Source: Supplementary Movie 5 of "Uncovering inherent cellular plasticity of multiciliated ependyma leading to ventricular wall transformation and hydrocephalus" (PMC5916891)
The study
Ependymal cells are multiciliated glial cells lining the brain ventricles of the mouse. The authors ask how stable their mature state is, what controls the transcription factor Foxj1 in them, and how they respond to different culture conditions, drugs and viruses.

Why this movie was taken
It shows primary cultures, grown from progenitors of the ventricle wall and already differentiated into mature ependymal cells, after being placed in high-serum progenitor proliferation medium. The paper lists this medium, for tissue wholemounts, as 10% serum with EGF and bFGF. A companion movie shows cells kept in differentiation medium. Cells are from foxj1-CreERt2/+; R26R-tdTomato mice: after tamoxifen-induced recombination, cells that expressed CreER from the foxj1 locus, and their progeny, carry red fluorescent tdTomato, shown here in grey. It marks lineage, not current Foxj1 level; unlabelled cells are not seen. Single panel, one image per hour, 60 h in total. No clock or scale bar is visible; the delay between medium change and first frame is not stated.

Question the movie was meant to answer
How do labelled mature ependymal cells behave in high-serum medium over 60 h, in shape, position and number?

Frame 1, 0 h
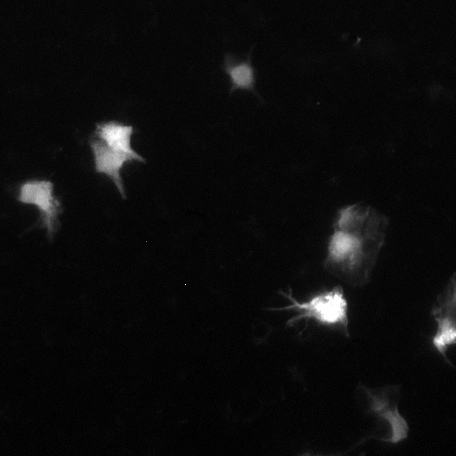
Ependymal cells are glia that line the brain ventricles as an epithelial sheet, joined by junctions, each bearing a tuft of motile cilia that moves cerebrospinal fluid. They arise from radial glia, stop dividing and build many basal bodies, and Foxj1 drives the motile-cilia programme. Other work regards the mature cells as postmitotic. Here they face serum, probably with EGF and FGF, signals that favour adhesion changes, migration and proliferation, so the experiment tests whether maturity holds once the supporting medium is withdrawn.

Cytoplasmic tdTomato marks cells with a foxj1-CreER history and outlines their bodies, but reports neither cilia nor current Foxj1. About eight labelled cells are scattered here, two of them closely apposed; the dark space between them probably holds unlabelled cells.

The cells already differ in shape. One is spread broad and thin around a thick, probably nuclear region, close to an epithelial form. Others are angular with tapering extensions, and the brightest has a compact body with branched processes on one side. These shapes may be an early response to serum, since the delay after the medium change is unknown, or ordinary variation in culture. A single frame cannot show motility or division, so these positions and this count are the baseline.

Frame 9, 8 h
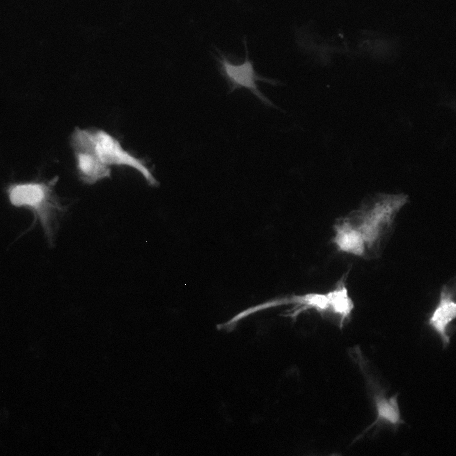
The labelled cells are remodelling from compact or sheet-like shapes into polarised, process-bearing ones, mostly without moving their cell bodies far. The brightest cell shows the sequence best: its several branches lengthen over the first hours, then one becomes dominant by about 7 h and ends in a small spread tip, while the others stay short. This probably reflects actin-driven growth at the tip, with microtubules stabilising the winning branch. Its body is now two-lobed, which could be the nucleus or cytoplasm shifting toward the process; division is not established. On its far side it also raises a hair-thin filament that reaches the edge of the broad cell from about 3 h, so the cells already probe a labelled neighbour.

Extension is paired with retraction. The broad cell narrows toward a pointed protrusion, and within the apposed pair one cell loses its tail while the other grows a long taper. The smallest cell sends out longer thin processes.

The same eight cells persist, and a very dim ninth cell becomes discernible as its tdTomato signal rises about threefold. Mature cells thus remain plastic in shape, but tdTomato cannot show whether they keep cilia or Foxj1, and attributing this to serum needs the companion movie.

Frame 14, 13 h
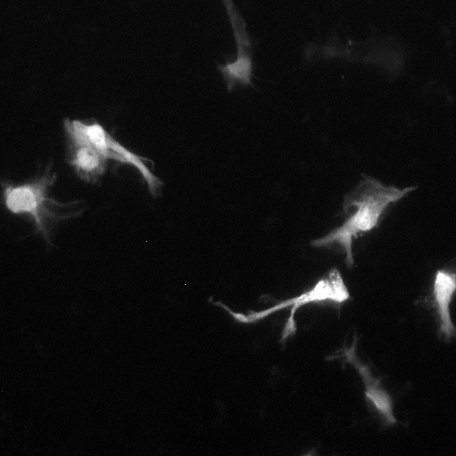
Polarisation spreads to more cells, still with little travel. The small star-shaped cell repeats the brightest cell's sequence: one of its several thin processes thickens and lengthens beyond the field, while most others shrink. This is probably a competition in which adhesion and microtubules stabilise one protrusion at the expense of its siblings.

The broad cell's thick, probably nuclear region shifts from one corner toward its centre, and new processes grow out on that side, forking by 13 h. Probably the cytoskeleton recentres the nucleus as protrusion reopens at the former rear, so its polarity is not fixed. The edge cell likewise makes a side process by 11 h and largely withdraws it by 13 h.

In the brightest cell, the short branches resolve into one side branch with a swollen tip, while the two lobes draw together into a compact body, which weakens the idea of division. The apposed pair stays together. No labelled cell divides or disappears; serum has so far accompanied remodelling, not visible proliferation.

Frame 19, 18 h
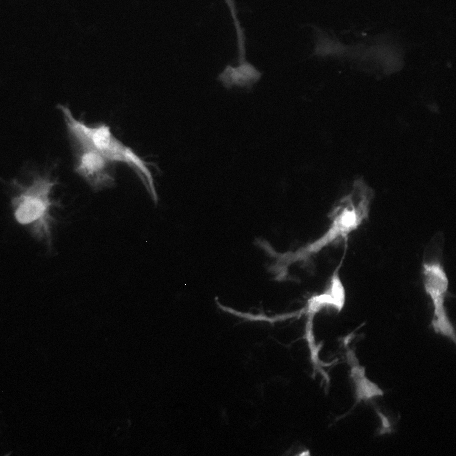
The labelled cells are now meeting neighbours through their processes as they continue to repolarise. At 13 to 15 h the broad cell lowers one prong of its fork toward the brightest cell, whose body rises to a cone facing it; by 16 h the two tips are joined and drawn out into a thin strand. Both cells therefore probably contribute to it. The drawn-out cone suggests adhesion under tension, though fusion cannot be resolved. The brightest cell's side branch also curves toward the lower cell and appears to touch its process from 16 to 17 h, but a gap separates them at 18 h, so this contact was probably a weak, transient one.

That branch now rivals the main process, which has thinned, so my winner-takes-all account was too rigid: dominance is reversible. The broad cell withdraws its sheet on one side while a branching process advances on the other, probably through rear contraction coupled to actin-driven growth. The edge cell extends a thin lamella from 15 h, and the upper cell of the apposed pair becomes bipolar. Cell bodies shift only modestly, and no division or loss is visible.

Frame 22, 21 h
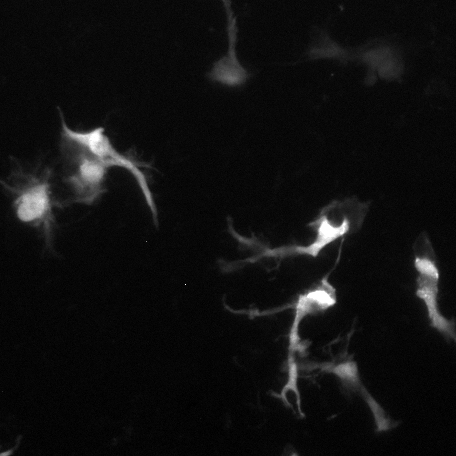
The cells are beginning to move their bodies along the polarity they have set up. The broad cell's thick, probably nuclear region advances toward its forked leading process, leaving a thin sheet behind. This looks like nuclear translocation, probably driven by microtubule motors and rear actomyosin contraction. A round cytoplasm-free area enlarges at its rear by 21 h: a vacuole, a hole in the sheet or an unlabelled neighbour could explain it.

The brightest cell completes the reversal. Its side branch lengthens into the dominant process and forks at the tip while the former main process thins and shortens. The strand to the broad cell persists as both bodies shift, so this contact is durable, though its adhesion molecules are unknown.

The lower cell sends fine branches to the brightest cell's new process by 19 h, then a broader arm that meets or crosses it from 20 h, so that contact was renewed rather than abandoned. Part of another labelled cell enters at the field's corner, which is arrival, not proliferation; no division is visible.

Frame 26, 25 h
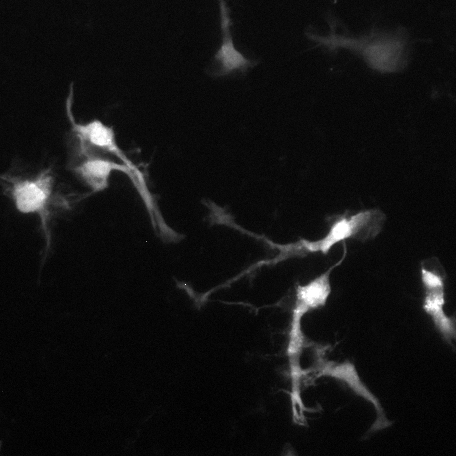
The cells are now putting their effort into leading processes rather than body movement. The broad cell's thick, probably nuclear region stalls, even drifting slightly rearward, while both prongs of its fork lengthen greatly and spread at their tips. Tip growth and nuclear translocation therefore seem to alternate, as in many migrating neural cells. Its cytoplasm-free area shrinks within an hour and is nearly gone by 23 h, as the rear sheet gathers into a compact lobe; a closing hole or collapsing vacuole fits better than a persistent neighbour.

In the brightest cell, the former main process thins to a thread that appears to reach the broad cell's lower prong by 25 h. Its new process thickens, probably by cytoplasmic inflow, and stays enmeshed with the lower cell's branches.

Within the apposed pair, both cells now appear to send processes along one shared path, perhaps by mutual adhesion. The edge cell shortens into two bright lobes, but no division is established. The corner cell leaves view.

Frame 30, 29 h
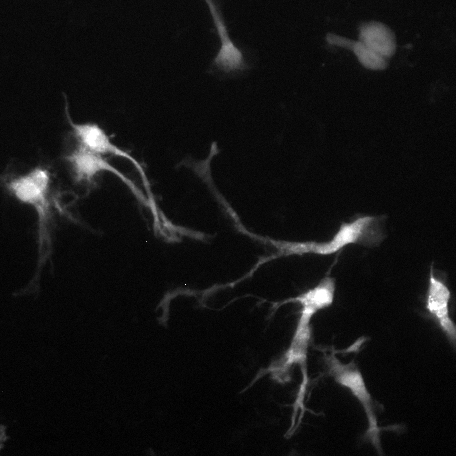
A labelled cell now appears to divide, the first good evidence of proliferation in this Foxj1 lineage here. The dim ninth cell, beyond the broad cell, keeps a single body with fine processes through 28 h; at 29 h its outline shrinks by nearly a fifth while its total tdTomato is conserved, and it becomes two smooth lobes split by a sharp cleft. This fits mitotic rounding and cytokinesis between hourly frames. One lobe keeps a stout process, as dividing human radial glia can (PMC5290330). Separation of the lobes must confirm two daughters. Its tdTomato has risen about twelvefold since the start, by reporter build-up, thickening or focus, and cannot show whether the parent was still multiciliated or had first lost that state. That serum triggered this is plausible but not shown by one cell.

The other cells keep exploring. The lower cell pulls its broad arm off the brightest cell's process and sends a new one away from 27 h, while that process sprouts a side branch, so the contact is again mostly released. The strand to the broad cell thins and straightens, probably under tension. The edge cell's two lobes merge into one body by 29 h, which argues against division there.

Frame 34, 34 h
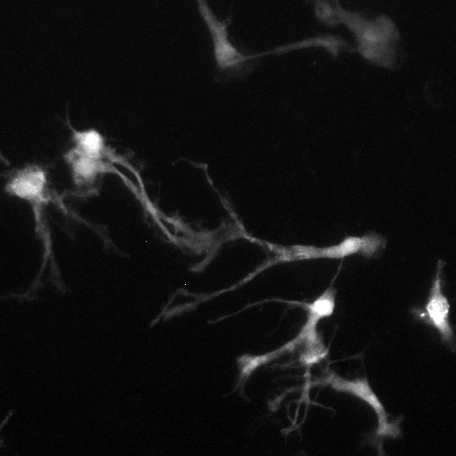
The probable division is now followed by spreading: by 31 h the two rounded lobes have become two flattened bodies, parted by a dark gap and each with processes of its own, as daughters re-adhering after mitosis would. The gap narrows at 33 h and by 34 h the bodies overlap in one irregular mass. Division is therefore the best reading, though incomplete cytokinesis followed by re-joining cannot be excluded. The stout process kept through mitosis stays with the lower body, swells along its length and appears to reach the upper bipolar cell by 33 h.

Elsewhere, the cells redirect protrusions at new branch points. The tip of the apposed pair's shared processes lengthens toward the broad cell's upper prong and meets it by a thread at 31 h; the prong then sprouts a branch there that broadens into the contact by 33 h, while its old tip thins. Contact probably stabilises the new branch, drawing cytoplasm from the old one.

The brightest cell does the same: a side branch becomes its leading arm as the former one shrinks to a thin arbor. The lower cell sends an arm across that arbor again while its opposite arm withers. Cell bodies barely travel.

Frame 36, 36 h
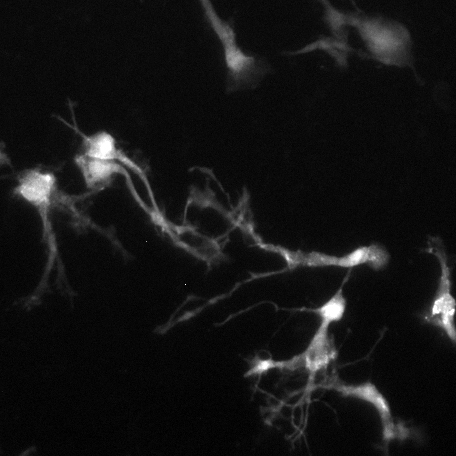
The cells are letting go of contacts and re-probing, which shows their adhesions are provisional. The broad cell's upper branch peels off the apposed pair's processes between 34 and 35 h, leaving only thin strands, and by 36 h its end has re-spread into a ruffled fan and spike. So the contact did not stabilise that branch, as I suggested. Probably adhesions turned over while actomyosin pulled the arm back and actin growth reopened at its tip.

The process from the probably divided cell likewise parts from the upper bipolar cell at 35 h and withdraws, while that bipolar cell spreads a lamella. The two daughters' outlines can no longer be told apart in the smooth rounded mass; the branched lobe beside it is the swollen stretch of the old process, still joined by a thin link, and not a daughter.

The brightest cell's leading arm thins and its tip condenses as its fine arbor re-branches. The edge cell lengthens a process with a spread tip. A sharp seam and two separate stalks confirm the pair as distinct cells. Slight common displacement is field drift; no new division or loss is visible.

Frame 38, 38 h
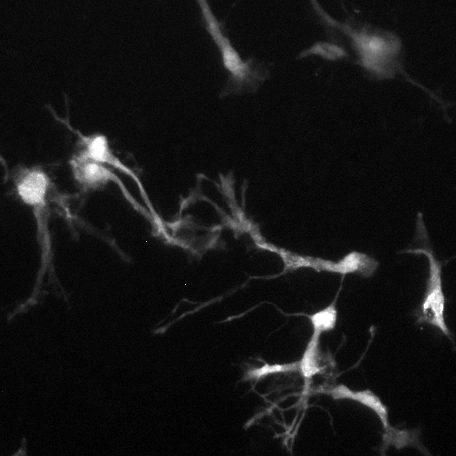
The probably divided cell is cutting off the swollen part of its old process. That branched lobe narrows to a faint link with the larger body at 37 h and sits apart as a small spindle by 38 h, while the larger body sends a long process the opposite way. The lobe formed on the stout process kept through mitosis, and both rounded bodies remain within the larger mass, so its parting is process remodelling, perhaps shedding of cytoplasm, rather than two daughters separating. A link too thin to see remains possible.

The broad cell converts its tip from a compact tuft of short spikes at 37 h to a fan of longer fingers, probably through renewed actin-driven growth, and touches the pair's shared processes again. Its lower prong thins, as if it shares limited cytoplasm with that branch.

The edge cell forks, its new tapered lamella lengthening beside an older side arm. Dark vacuole-like spaces persist in its body, perhaps from endocytosis or stress, but it keeps protruding, so they do not signal death.

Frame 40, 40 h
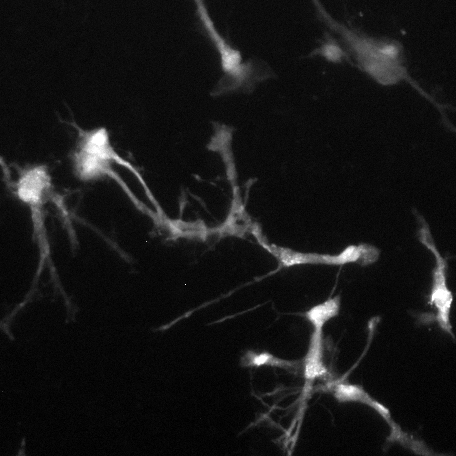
The cells are pruning trial protrusions down to a few thicker arms, as the broad cell shows most clearly. One finger of its fan outgrows the others at 39 h and by 40 h is a stout process ending in a spread, palm-like tip, while most neighbouring fingers shrink to stubs and threads. The sheet at the end of the apposed pair's shared processes meanwhile condenses into a thicker bridge that meets the base of the fan, so that contact is being rebuilt, probably mainly from the pair's side. Actin growth and microtubule entry probably favour the surviving finger. The lower prong loses its tip branches and straightens, suggesting tension.

The edge cell undoes its fork, folding it into a single leading process; its vacuole-like spaces are no longer evident, so they were probably transient. The brightest cell's leading arm gathers cytoplasm into a bright bead on a thinning stalk, while its body is drawn toward the strand.

Beside the probably divided cell, the cut-off piece of process rounds up with a short tail. Living cytoplasm can do this without a nucleus, so it is no sign of a separate cell. No new division is visible.

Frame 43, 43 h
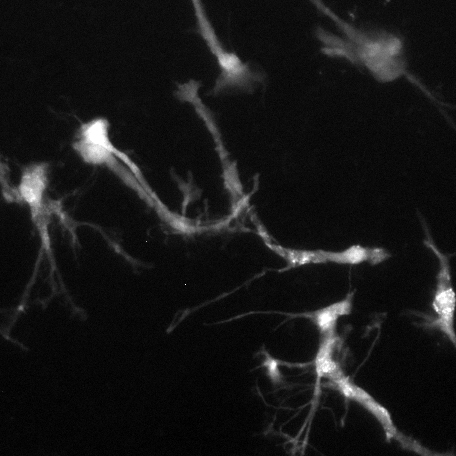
The broad cell consolidates the finger that won its earlier competition: the arm keeps lengthening past the upper bipolar cell, its tip narrowing at 42 h and re-spreading into a palm by 43 h, while its base thickens. Growth at the tip probably alternates with adhesion and cytoplasmic inflow. Beside it, the apposed pair's two stalks zip together along much of their length, which supports mutual adhesion.

The brightest and lower cells are now joined by a thick bright band where only thin links ran at 40 h, filling in from 41 h. Cytoplasm advancing along that contact, or overlap of the two cells, could explain it; fusion cannot be resolved. The brightest cell's bead meanwhile turns and sprouts fine branches on its thinner stalk.

At the probably divided cell, finger-like lobes push out from the larger body from 41 h and run up to the small rounded piece, so the two again look continuous. The piece was thus either re-joined or never fully cut off, as expected of a beaded process. No labelled cell disappears.

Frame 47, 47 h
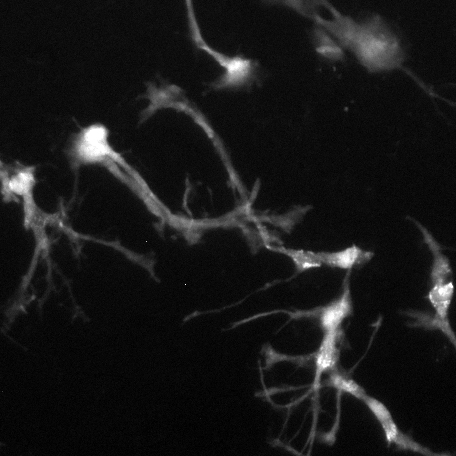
The cells keep pushing out leading processes while their bodies lag or move separately. The broad cell's long arm extends further, but its fan-like tip turns toward the pair and away from the upper bipolar cell, probably through uneven tip adhesion. The bipolar cell withdraws its lamella, perhaps independently.

At the pair's crossing with the broad cell, a new lamella opens from 45 h and broadens toward that cell's body; which cell owns it is unclear. The pair's bodies increasingly overlap, but two stalks persist, so fusion is not supported. The branched cell beside them shifts its body away from its lengthening arm, while a thin link to the pair becomes clearer by 46 h.

The strand between the broad and brightest cells thickens into a cone, suggesting cytoplasm enters this durable contact. The brightest cell's bead disperses at 46 h into a flared tip on a thicker stalk, so it was probably a temporary cytoplasmic store.

The beaded process beside the probably divided cell flattens into a small, nearly separate sheet around a bright bar; the larger mass does not divide again.

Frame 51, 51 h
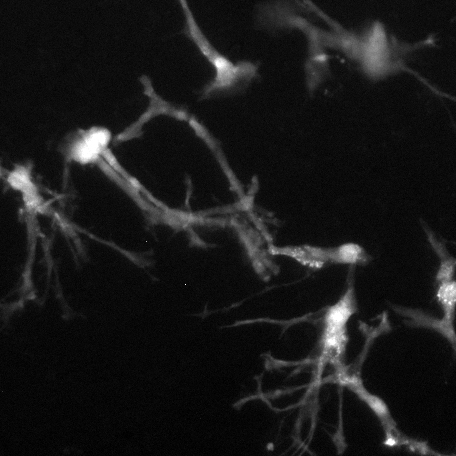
The cells keep sending protrusions toward labelled neighbours while their bodies stay near their posts. The broad cell splits the palm of its long arm into two: one branch turns toward the pair and reaches the edge of its bodies by 50 to 51 h, though touch cannot be distinguished from close approach. At the crossing, the lamella now looks continuous with the pair's process, so the pair probably owns it. It advances alongside the broad cell's arm and breaks into finger-like tips near that cell's body, while the neighbouring fan shrinks to threads, probably as actin growth shifts between fronts.

Near the brightest–lower cell junction, a hair-thin side process thickens from 48 h, briefly loops at its tip, then forks close to the edge cell's side arm, as if cytoplasm entered a stabilised branch. The brightest cell's two lobes draw together into one body, again arguing against division there.

The probably divided cell now shows a bright upright body across a dimmer, broader one, which could be two overlapping daughters or one unevenly thick cell; it extends a new process by 51 h, and the small piece beside it opens into a sheet. No further division and no death is visible.

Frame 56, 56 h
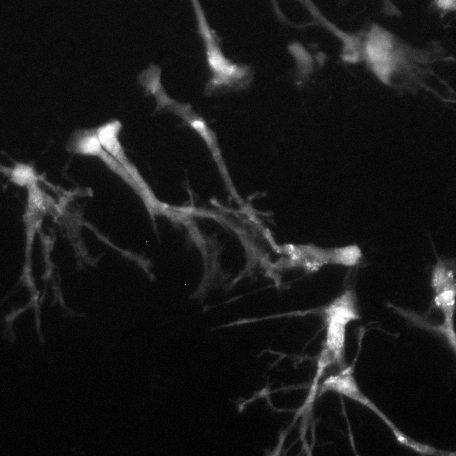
The cells are testing contacts, dropping weak ones and keeping others. The broad cell withdraws the branch that had reached the pair, thinning it to a spike by 53 to 54 h, while the opposite branch spreads into a stable palm; that approach was therefore transient. The pair's lamella instead reaches the broad cell's body by 56 h, and new veil-like processes open from the shared stalk from 55 h. A cleft widens between the pair's bodies from 54 h, confirming two cells.

A thick cytoplasmic swelling in the lower cell, probably containing its nucleus, shifts along its process toward the brightest cell mainly between 53 and 54 h, leaving a thin tail. This looks like rapid nuclear translocation, probably pulled by motors or rear contraction. Its neighbouring forked side process shrinks to threads.

Beside the probably divided cell, the small sheet parts from the large body by 54 h and gathers into an elongated piece, while the larger body fans out away from it. Its origin on the old process makes a cytoplasmic remnant more likely than a daughter. Another labelled cell enters at the corner, so it does not count as proliferation.

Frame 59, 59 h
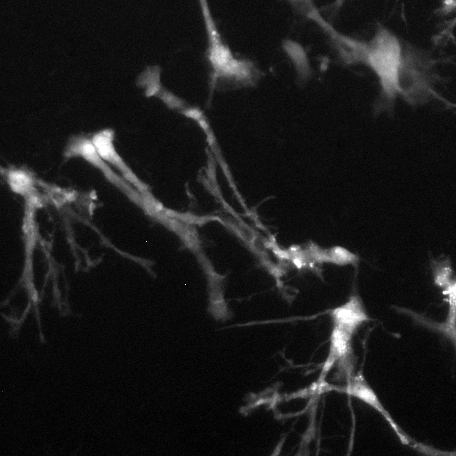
The cells are consolidating exploratory veils into fewer, thicker arms. The pair's two veils resolve by 57 h into one blunt process that lengthens away from its bodies, meets the thread left of the broad cell's lower prong and ends in a club-like tip, while its link toward the broad cell thins. A new arm also grows from the crossing alongside the broad cell's long arm from 57 h. The lower cell thickens its arm across the brightest cell's processes from 57 h and spreads the tip. Bright granules appear along this arm as the cell's swelling slips back the other way, so the nuclear advance I inferred was at least partly reversed. The granules may be vesicles or tdTomato aggregates.

The upper bipolar cell sends a thin process that appears to reach the broad cell's long arm from 57 h. The strand between the broad and brightest cells narrows to a thread but holds.

Beside the probably divided cell, the elongated remnant stays apart, and a tiny piece next to it seems tied to the large body by a faint thread, as expected of a pinched-off process; the larger body opens a new lamella. Near the end, the lineage shows marked remodelling, modest body movement and one probable division.

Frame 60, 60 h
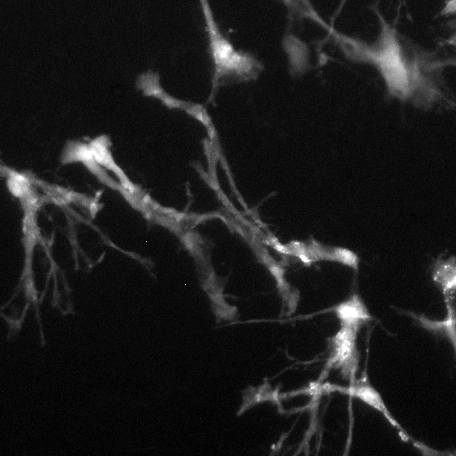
The cells end the movie still remodelling in place. The process at the crossing, probably the pair's, pushes past the broad cell's body: a bright swelling appears along it and its frayed tip fills into a small lamella beside the brightest cell's long side process, probably as cytoplasm flows in and actin growth reopens. The broad cell's own lower prong remains a bare thread. The new arm beside the broad cell's long arm lengthens, the pair's blunt process and the lower cell's arm widen at their tips, and the brightest cell's short bulb-tipped process thins. The strand between the broad and brightest cells holds. The pair's bodies overlap again, but two stalks remain.

The remnant beside the probably divided cell broadens, and the tiny piece next to it is linked by a faint thread to the larger cell's upper process, so it is probably still part of that cell's old process.

Over 60 h the original eight labelled cells persist, changing shape greatly and position modestly, and the dim ninth cell probably divided once. Mature-lineage cells thus look highly plastic in form, with proliferation rare in this field; whether they kept cilia or Foxj1 needs other markers.

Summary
Ependymal cells normally hold an epithelial shape through junctions and cytoskeleton. Here, high-serum medium, probably with growth factors, surrounds tdTomato-marked Foxj1-lineage cells that become polarised and branched while their bodies stay nearly in place. Most start compact, angular or sheet-like (0 h). Over 8–13 h several grow one dominant process, probably by actin-driven tip growth with microtubule support. From 16 h processes make lasting contact with labelled neighbours. The broad cell's thick, probably nuclear region advances by 21 h and then stalls while its leading fork lengthens. Dominance is reversible: the brightest cell swaps its leading process by 21 h, and the broad cell's branches alternate through 36–47 h. Most contacts are provisional, but one strand, between the broad and brightest cells, holds from 16 to 60 h. The pair's stalks run together by 43 h. A dim ninth cell rounds up, cleaves at 29 h and shows two separate bodies at 31 h, most likely a division, before these overlap again. By 60 h the cells are long, arborised and still remodelling.

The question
Partly answered. Shape is clear: every original labelled cell changes strongly, with processes repeatedly growing, branching and withdrawing; the labelled area grows about 3.4-fold and its summed process length about fivefold, partly through the brightening ninth cell and new arrivals. In the companion differentiation-medium movie, cells stay compact over 60 h (about 1.3-fold and 1.4-fold), which supports the medium as the cause, though each is one field. Position is fairly clear: bodies shift by about a tenth of the field or less, some of it drift. Number is less clear: the eight starting cells persist without death, corner arrivals are not births, and one division, at 29 h, is probable. It follows the same rounding, cleft and two-body sequence as the division marked in the study's other high-serum culture movie, but incomplete cytokinesis is not excluded. Elsewhere, brain ependymal cells in culture entered mitosis with FGF-2 and EGF (PMC11049274). The small piece later beside it arises from the parent's old process and is probably a remnant. tdTomato cannot report cilia or current Foxj1.

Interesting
1. A strand between the broad and brightest cells survives about 44 h while other contacts turn over. It forms where a prong of the broad cell meets a cone of the brightest cell, hours after a hair-thin filament between them (3–8 h) was lost. It could be a rebuilt junction or a cytoplasmic bridge. Persistence is fairly certain, its nature unknown. Junction staining, electron microscopy and photoactivated dye transfer would distinguish these.

2. Branches within a cell seem to trade off: the broad cell's lower prong thins as its upper arm grows from 38 h, and is only a thread by 56–60 h. Limited cytoplasm or cytoskeletal supply could explain this. I am moderately confident of the pattern, not the cause. Imaging actin and microtubules while ablating one branch should show whether its sibling grows.

3. Bright granules become conspicuous in several cells, in the edge cell by 25 h and in the broad cell later. They could be lysosomes holding tdTomato, or reporter aggregates. Similar granules appear in the compact cells of the differentiation-medium movie, so they are not specific to serum or to remodelling. Confidence in their origin is low. LAMP1 and LC3 markers with autophagy inhibition would test it.

